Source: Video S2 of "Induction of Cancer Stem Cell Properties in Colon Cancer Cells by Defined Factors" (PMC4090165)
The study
The authors retrovirally introduce OCT3/4, SOX2 and KLF4 (together "OSK") into the human colon cancer line SW480, keep the cells in ordinary serum-containing medium, and test them for cancer stem cell properties. They sort cells by flow cytometry according to how strongly they pump out the dye Hoechst33342.

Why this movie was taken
It shows "OSK-V50" cells, the OSK-transduced SW480 cells that stayed unlabelled by Hoechst even with 50 µM of the efflux inhibitor verapamil. After sorting they were cultured for five days, then filmed. A companion movie (Video S1) shows control M-V0 cells: empty-vector SW480 cells unlabelled by Hoechst without verapamil. Single greyscale transmitted-light panel (looks like phase contrast; the mode is not stated in the main text); no fluorescent marker is described. Original magnification ×20; no scale bar. The text gives 42 h of time-lapse imaging; no clock is printed and the interval between the 33 movie frames is not stated.

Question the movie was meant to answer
What shapes do these sorted cells and their colonies have, and how do their shape and position behave over time?

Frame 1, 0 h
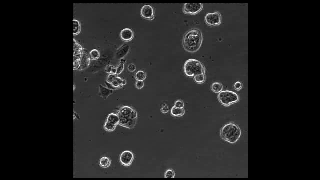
These are SW480 colon cancer cells carrying retroviral OCT3/4, SOX2 and KLF4, transcription factors that can push other cell types toward a stem-like state. The sort took cells that stayed free of Hoechst despite verapamil, which blocks ABC efflux pumps; they probably have strong or verapamil-resistant efflux, though poor dye uptake could look the same. Even unmodified SW480 cultures mix cobblestone-like adherent colonies, spindle-like cells and compact, poorly attached spheroids [PMC11379671]. Shape reflects a balance: integrin adhesion and actin protrusion spread a cell on the dish, while cortical tension and cell–cell adhesion round it up and compact its colony. The movie asks which side prevails in these cells, and whether their shapes and positions hold.

Five days after sorting, rounding dominates. Most cells sit as singles, doublets or smooth-edged compact bodies, and their strong phase halos indicate thick, poorly spread cells. Such widespread rounding this late is unlikely to be only mitosis or leftover detachment from the sort. The larger bodies are probably small colonies, whether grown from one cell or gathered from several; some could be single giant cells, since internal borders are hard to resolve. A few thin, spread cells beside the loose cluster show that the dish permits attachment. Small granular bodies nearby may be dying cells. Motility and division cannot yet be judged.

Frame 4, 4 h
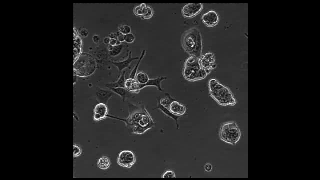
The rounded state is not fixed: within about an hour, cells of the loose cluster push out protrusions, and by 4 h several are thin spindles or stars. That speed fits actin-driven protrusion and new integrin adhesions rather than a change of cell identity. The large body beside the bright doublet also flattens to a granular centre with angular edges, so at least this one may be a single large cell rather than a compact colony. As it shifts away, a thin strand still links it to the doublet, probably a stretched adhesion or retracting tail.

Spreading is reversible: one large oval cell rounds up by 1 h and is flat again by 3 h. Elsewhere, smooth bodies stay compact, and one gathers with its small neighbours into an elongated mass, probably through cell–cell adhesion.

A lone round cell breaks into a cluster of small spheres, probably apoptotic, although persistent blebbing remains possible. No division is clear.

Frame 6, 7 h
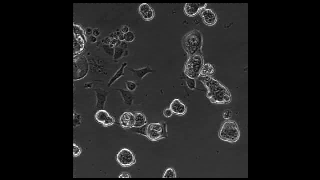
Two modes of behaviour now run side by side: thin cells crawl as individuals, while rounded bodies move and join without flattening. The spindles and stars that overlapped at 4 h have separated by 7 h, which suggests that their contacts are weak or short-lived and that actin-driven traction outweighs cohesion. The granular round cells that sat on them come off by 5 h, and a similar pair later rests beside the bright doublet, probably the same cells.

The large granular cell is polarised at 5 h, with a broad rounded front and a tail that tapers into the strand to the doublet. This favours the strand being an adherent trailing tail. By 7 h its body has drawn up into a dome while a thin skirt stays attached, so contraction does not require full detachment.

The elongated mass meets the neighbouring bodies to form a chain, and a three-lobed group smooths into an oval, consistent with cell–cell adhesion and cortical tension. No division is clear.

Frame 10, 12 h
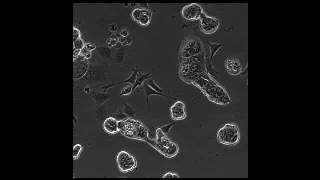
Cohesion gains the upper hand among the larger bodies. The chain closes into one continuous outline by 8 h, then broadens and flattens slowly. An internal border still crosses it at 12 h, favouring adhesion between cells or colonies over cell fusion. Its small granular neighbour comes away, so contact does not guarantee incorporation; at 8 h that cell carries a large translucent blister that is gone by 9 h, probably membrane swelling in a damaged cell.

The granular pair, probably the cells shed from the loose cluster, touches the bright doublet by 8 h and flattens into an oval body by 9 h, so shedding did not mean death. The adjacent large cell re-spreads, pushes out a lobe by 9 h and remains tethered.

Thin cells change shape and neighbours within about an hour, and several regroup without compacting. The best candidate division lies just above the oval body: a flat cell is replaced by a bright sphere at 9 h and by two flat cells side by side at 10 h, as expected for mitotic rounding and prompt re-adhesion. A small bright doublet among the thin cells at 8 h, followed by two slender cells at 9 h, may be another, but rapid crawling hides which cell it came from.

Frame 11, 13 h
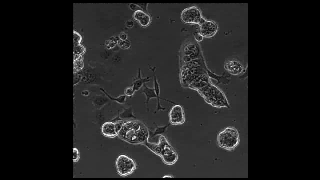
Thin cells remodel within an hour, while most compact bodies hold their shape and relative position. One thin cell becomes a long spindle with branched ends, and another draws out a long tail, as expected if actin protrusion and adhesion turn over quickly. The small lens-shaped cell beside them rounds up, which could be retraction or the start of mitosis; no division is visible yet.

The granular oval body beside the bright round cell changes most. Its ragged outline becomes smooth and broad, and its fine bright granules give way to larger rounded domains edged by bright crescents. These may be gaps between tightly packed cells or large vacuoles; engulfed cells are also possible. It stays joined to the lobed body, so the tether has outlasted both partners' reshaping.

The internal border of the elongated mass is less distinct, consistent with closer packing but not proof of fusion. A small round cell now sits near its upper end, origin uncertain.

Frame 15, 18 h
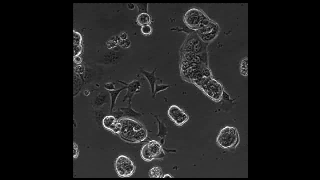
Cortical tension and cell–cell adhesion keep tightening and joining the thick bodies, while thin cells crawl and divide between them. The paired bodies above the elongated mass lose their narrow neck by 17 h and share a smooth, bean-shaped outline that meets the mass by 18 h. The lobed body withdraws its projection by 16 h and rounds into two adjoining domes. It comes to lie beside the oval body as their tether shortens, probably through actomyosin contraction. A spindle cell repeatedly contacts this junction, so it may also pull.

The lens-shaped thin cell that rounded up at 13 h turns bright and granular at 14 h, and by 16 h two small cells lie side by side in its place. This favours mitosis over simple retraction, although neighbouring thin cells crawl close enough to leave doubt.

In the elongated mass, the lower end roughens at 16 h, then smooths into a bright, distinct lobe against the flatter upper part. The fading border I noted at 13 h was therefore not progress toward fusion.

The oval body keeps a bright crescent throughout. Its round neighbour becomes multilobed by 18 h, through blebbing or division. The peanut-shaped pair near the top resolves into two unequal round cells by 17 h; late division or loosening of an existing doublet would both fit.

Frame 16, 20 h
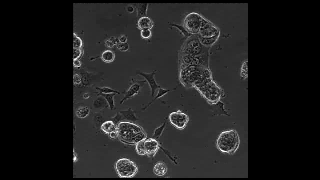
Adhesion and traction link another pair of thick bodies. The former lobed body, long tethered to the oval body, now presses directly against it, so a short chain forms: the multilobed round neighbour (called the lobed body from here on), the oval body and this two-domed body. Its two domes and the sharp border between them have persisted since about 14–16 h, which favours two adjoining cells over transient blebs, though not necessarily a fresh division. Thin cells beside it realign and one sends out a long process; they may pull on it, but its active crawling is also possible.

Below the granular cluster, a flat, spread cell appears to have rounded into a bright sphere with a thin tail, probably a retraction fibre. Mitotic entry or simple loss of adhesion would fit; two daughters would decide it.

The oval body's bright crescent fragments beside a newly distinct curved border; shifting gaps between packed cells now seem likelier than a fixed vacuole. The angular single body rounds up with a small bleb, while the elongated mass keeps its internal borders.

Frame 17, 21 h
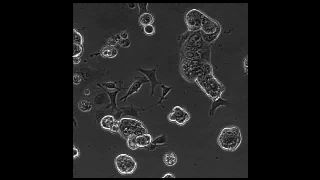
Cortical contraction and cell–cell adhesion draw the short chain closer together. The two-domed body slides in against the oval body and partly overlaps it, while a small round cell tucks in between the oval and lobed bodies. The neighbouring thin cell's long process is gone, and two short, broad cells now abut the domes. The domes move inward, away from where that process pointed, so cohesion explains this step better than my suggestion of pulling by thin cells.

The bright sphere with the tail elongates and shows two unequal compartments, one with bright and dark spots. This is a strong division candidate after rounding, but blebbing or early death would also fit; two daughters that re-spread would settle it. Its tail persists, so it remains anchored.

The single body's small bleb gives way to a cloverleaf of broad lobes, probably from large cortical blebs or from packed cells bulging apart. Multipolar division is possible but unproven. In the elongated mass, the internal borders persist, while the thin cell at its lower end spreads.

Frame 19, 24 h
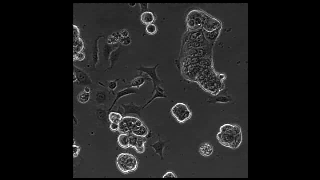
The rounded cell with the tail has most likely completed mitosis. By 22 h flat, dark cells occupy its place below the granular cluster, and by 24 h they are elongated, two of them still side by side. Re-spreading within about an hour fits daughters rebuilding integrin adhesions and argues against early death. A third thin cell lies nearby; it could be from a three-way division or have crawled in.

The cloverleaf body smooths by 22 h and is only angular at 24 h, so its lobes were probably reversible cortical bulges, not multipolar division.

In the chain, the oval body's internal borders sharpen into separate rounded compartments, favouring packed cells over vacuoles. The two-domed body swings beneath it and becomes three-lobed, while the lobed body briefly puts out a point and then compacts. Cohesion thus permits rearrangement. The large round body also develops clefts and internal borders, suggesting a multicellular colony.

Thin cells leave both the chain and the elongated mass, showing that these contacts are temporary.

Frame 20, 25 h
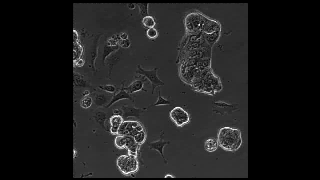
Adhesion now recruits another thick body: the three-lobed body's lowest lobe narrows into a short neck that reaches the large round body below, joining it to the chain. The recruited body loses its circular outline and becomes lobed, as expected if the new contact pulls on it or redistributes cortical tension, though active contraction would look similar. Bright bands across the neck suggest borders between adjoining cells and give no evidence of fusion. Beside the oval body, the lobed body and small round cell tighten into one hourglass outline.

Elsewhere, the granular sphere, which has crossed the open dish without spreading, comes to touch the clefted body, probably by drifting. That body smooths within the hour as its internal borders fade. This weakens my reading of a multicellular colony, although compaction could hide borders.

The small bright cell on the lower flank of the elongated mass no longer protrudes, and no free cell appears nearby, so it was probably drawn into the flank or flattened against it. The two linked star-shaped cells separate and one contracts into a triangle, so thin-cell contacts still turn over quickly. The likely daughters remain spread, supporting completed mitosis.

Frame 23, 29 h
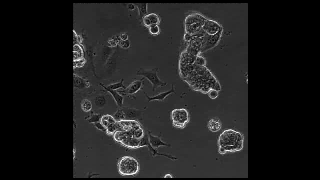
Adhesion proves reversible even between thick bodies. The neck recruiting the large round body shortens and broadens by 26 h, but that body separates by 28 h and regains a circular outline, as expected if the contact had been pulling on it. The three-lobed body draws up against the oval body, and the two compact into one rounded outline. Its tapered edge meets a star-shaped cell by 26 h; pulling by that cell is possible, but contraction within the chain would look similar.

The elongated mass narrows, then notches sharply at 29 h, probably as contraction strains cell contacts. A small round cell bulges at the notch. The spread cell touching the lower tip at 26 h is replaced there by a round one, probably the same cell rounded up.

In the top doublet, the upper cell becomes lobed at 26 h, then larger with two compartments by 29 h, favouring division with attached daughters, although blebbing remains possible. The granular sphere leaves the clefted body, so that contact was transient. The likely mitotic daughters flatten further.

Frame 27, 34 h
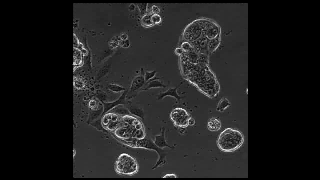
A thin cell gives the clearest division so far: the star-shaped cell above the spindle rounds up by 30 h, is a close pair by 32 h and two flat cells by 33 h. Rounding, pairing and prompt re-spreading fit mitosis followed by renewed integrin adhesion, so the spread state is proliferative.

The elongated mass loses its sharp notch by 32 h and stays joined, so that strain was relieved without splitting. Small round cells bulge from its flank, and at 33–34 h a cell leaves its lower tip and flattens, probably a resident or previously attached cell.

Along the chain's lower edge, a flat sheet extends into a long process while the thick domes stay compact, so spreading and cohesion coexist within one cluster. Thin cells also stretch around its upper flank.

Cell loss becomes visible alongside growth. On the open dish beyond the chain's lobed end, beside a second granular sphere, a formerly flat cell turns granular by 30 h and is soon ringed by particles, probably dying. The single body sheds small granular fragments at 30 h, one of which stays attached as a round bleb or remnant. Free debris begins to build up across the dish. The top doublet gains a third unit by 34 h, but it is dim and granular, so it may be a dying cell or fragment and does not confirm division.

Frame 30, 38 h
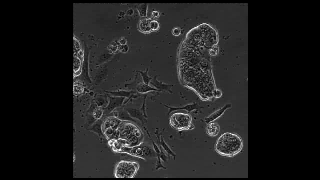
Another thin cell divides quickly. The star-shaped cell beside the chain's process rounds into a small sphere by 35 h, and two slender cells occupy its place by 37 h, lying nearly parallel at 38 h. Mitotic rounding and renewed adhesion fit best, again placing proliferation in the spread state.

The elongated mass shows a sharp border across its middle at 35 h, but its waist then fills in and its borders fade as it flattens. Spreading and compaction probably hide the contacts; fusion remains unproven. A small round cell comes off its flank by 37 h, while others bulge from its concave side and lower tip, so it sheds cells while staying cohesive.

In the chain, a large rounded compartment at 37 h gives way to bright, irregular lobes at 38 h, through blebbing, division or early death. The flat sheet's process shortens and leaves a separate thin cell, so I probably counted that cell as part of the process.

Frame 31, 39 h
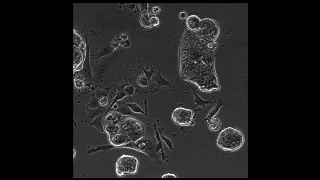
Cells packed inside the elongated mass become distinct again: its smooth upper end bulges into two domes, one small and bright, with a sharp cleft between them. Local rounding against weaker neighbouring contacts would do this, probably through cortical tension, although large blebs or division remain possible. It supports my view that spreading hid the borders. The small round cell at the lower tip is no longer separate and that edge is now angular and ruffled; the cell may have flattened into the mass or detached.

In the chain, the bright irregular lobes give way to a smooth, rounded compartment, favouring reversible blebbing or completed division over early death. A long, thin process or cell now reaches out from beneath it, so protrusion is rapid even beside compact domes.

Among the thin cells, one in the star-shaped group rounds up, either entering mitosis or losing adhesion. The cell above the single body changes from spindle to star and reaches toward the mass.

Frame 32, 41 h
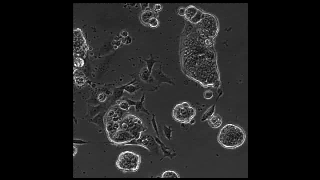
Proliferation now appears inside a cohesive colony too. The bright domed cell at the top of the elongated mass is replaced by two adjoining compartments with a sharp border, so the rounding at 39 h was probably mitotic. Re-spreading is not yet seen, and a previously hidden contact could look similar. If correct, division is not confined to the spread cells.

At the lower end the ruffled edge smooths and tapers. The star-shaped cell below it is gone and a bright sphere sits close by, probably that cell rounding up, though the mass could have released it.

The long process beneath the chain was a crawling cell: a spindle now lies well away, still joined by a thin thread, probably a trailing tail or retraction fibre. The rounded cell in the star-shaped group flattens without a visible pair, favouring transient adhesion loss over mitosis. The single body becomes scalloped again, so its contour still fluctuates, through cortical bulging or loosening of packed cells.

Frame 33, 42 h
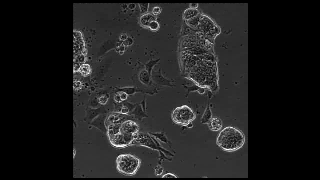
Both states are still active at the end. A flat cell above the chain is replaced by a bright, tightly paired doublet, most likely another spread cell rounding and dividing, although no re-spreading follows to confirm it.

Inside the chain, one compartment contracts into a sharply outlined sphere while the granular sheet below stretches toward the thin cells, so cortical tension and protrusion again act side by side. The spindle and its thread are gone, having probably crawled out of view.

The two compartments atop the elongated mass flatten and their border softens but persists, compatible with daughters settling in, though mitosis remains unproven. At its lower end, the free sphere is replaced by a small round cell against the edge and a star-shaped cell beside it; reattachment or re-spreading would fit. The single body smooths again.

Over 42 h, thick bodies mostly cohere while thin cells switch shape, exchange neighbours and divide. Single cells pass between round and spread shapes, but no thin cell was clearly followed into a compact colony, so full interconversion is unproven. Debris scattered over the dish shows that some cells die as others multiply. Shape alone cannot establish stemness.

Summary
Shape here reflects a balance between spreading (actin protrusion, integrin adhesion) and rounding (cortical tension, cell–cell adhesion); these mechanisms are inferred, not labelled. At 0 h most cells are thick and rounded, but by 4 h the loose cluster has put out spindles and stars. From 7–8 h neighbouring thick bodies join into an elongated mass, which takes in the pair above it by 18 h and stays joined to 42 h. A second chain assembles by 20–21 h, recruits a large round body at 25 h and releases it by 28 h, so cohesion is reversible. Thin cells keep crawling and exchanging neighbours, and they probably divide at 9–10, 13–16, 20–22, 30–33 and 35–37 h by rounding and then reappearing as two cells. Division inside the colonies is less certain. Single cells switch between round and spread, but no thin cell was clearly followed into a compact colony. Some cells are lost: one sphere breaks into small spheres by 4 h that neither spread nor grow through 42 h, as expected of apoptotic remains, and debris builds up from about 30 h.

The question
The sorted cells take two main forms: thick, rounded cells or compact colonies with smooth to lobed edges, and flat spindle or star-shaped cells. Isolated compact bodies move less than half their own width in 42 h and change mainly in outline. Larger colonies also keep roughly their place but merge, bend, rearrange and partly flatten. Thin cells change shape and position within about an hour, and one loose granular sphere travels between bodies without spreading.

The companion control (empty-vector M-V0) looks different. Its cells stay mostly small, round and uniform, multiply into loose, grape-like colonies with visible cell borders, and include only a few nearly stationary spindle or spread cells, with little debris. The OSK-V50 field therefore has more fluctuating outlines, smoother compact bodies and far more crawling cells. The two films also differ in the Hoechst gate, and each shows one field, so the contrast cannot be assigned to OSK alone, nor to stemness. Compact spheroids and spindle-like cells also occur in ordinary SW480 cultures [PMC11379671].

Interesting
1. Isolated compact bodies enlarge in place. The bodies below the chain and near the centre roughly double in outline area over 42 h (about 2.3- and 2.1-fold) while their halos remain bright. The first gains about 1.7-fold within 8 h, which seems fast for division alone; partial flattening probably contributes, and another body appears to take in a small neighbour at 3–4 h. I am confident of the widening, less so of its cause, and an isolated control cell also widened. Nuclear-reporter imaging in three dimensions would count cells and measure volume.

2. Spread cells rise from about four at 0 h to about ten by 4 h, before any clear division, and at least fifteen at 42 h. Spreading of rounded cells probably starts the rise; division adds later and immigration may help. A sorted population may thus be regenerating diversity, as SW480 side-population clones do when they give rise to main-population cells [PMC4945093]. I am moderately sure. Barcoded lineage tracing, with re-sorting and Hoechst efflux tests of each form, would separate these.

3. Sharply outlined spheres appear within the chain (24, 34 and 42 h). They could be tightly packed neighbours, vacuoles or cells inside cells (entosis); confidence in entosis is low. Mixing two membrane-labelled populations, with confocal imaging and ROCK inhibition, would test it.

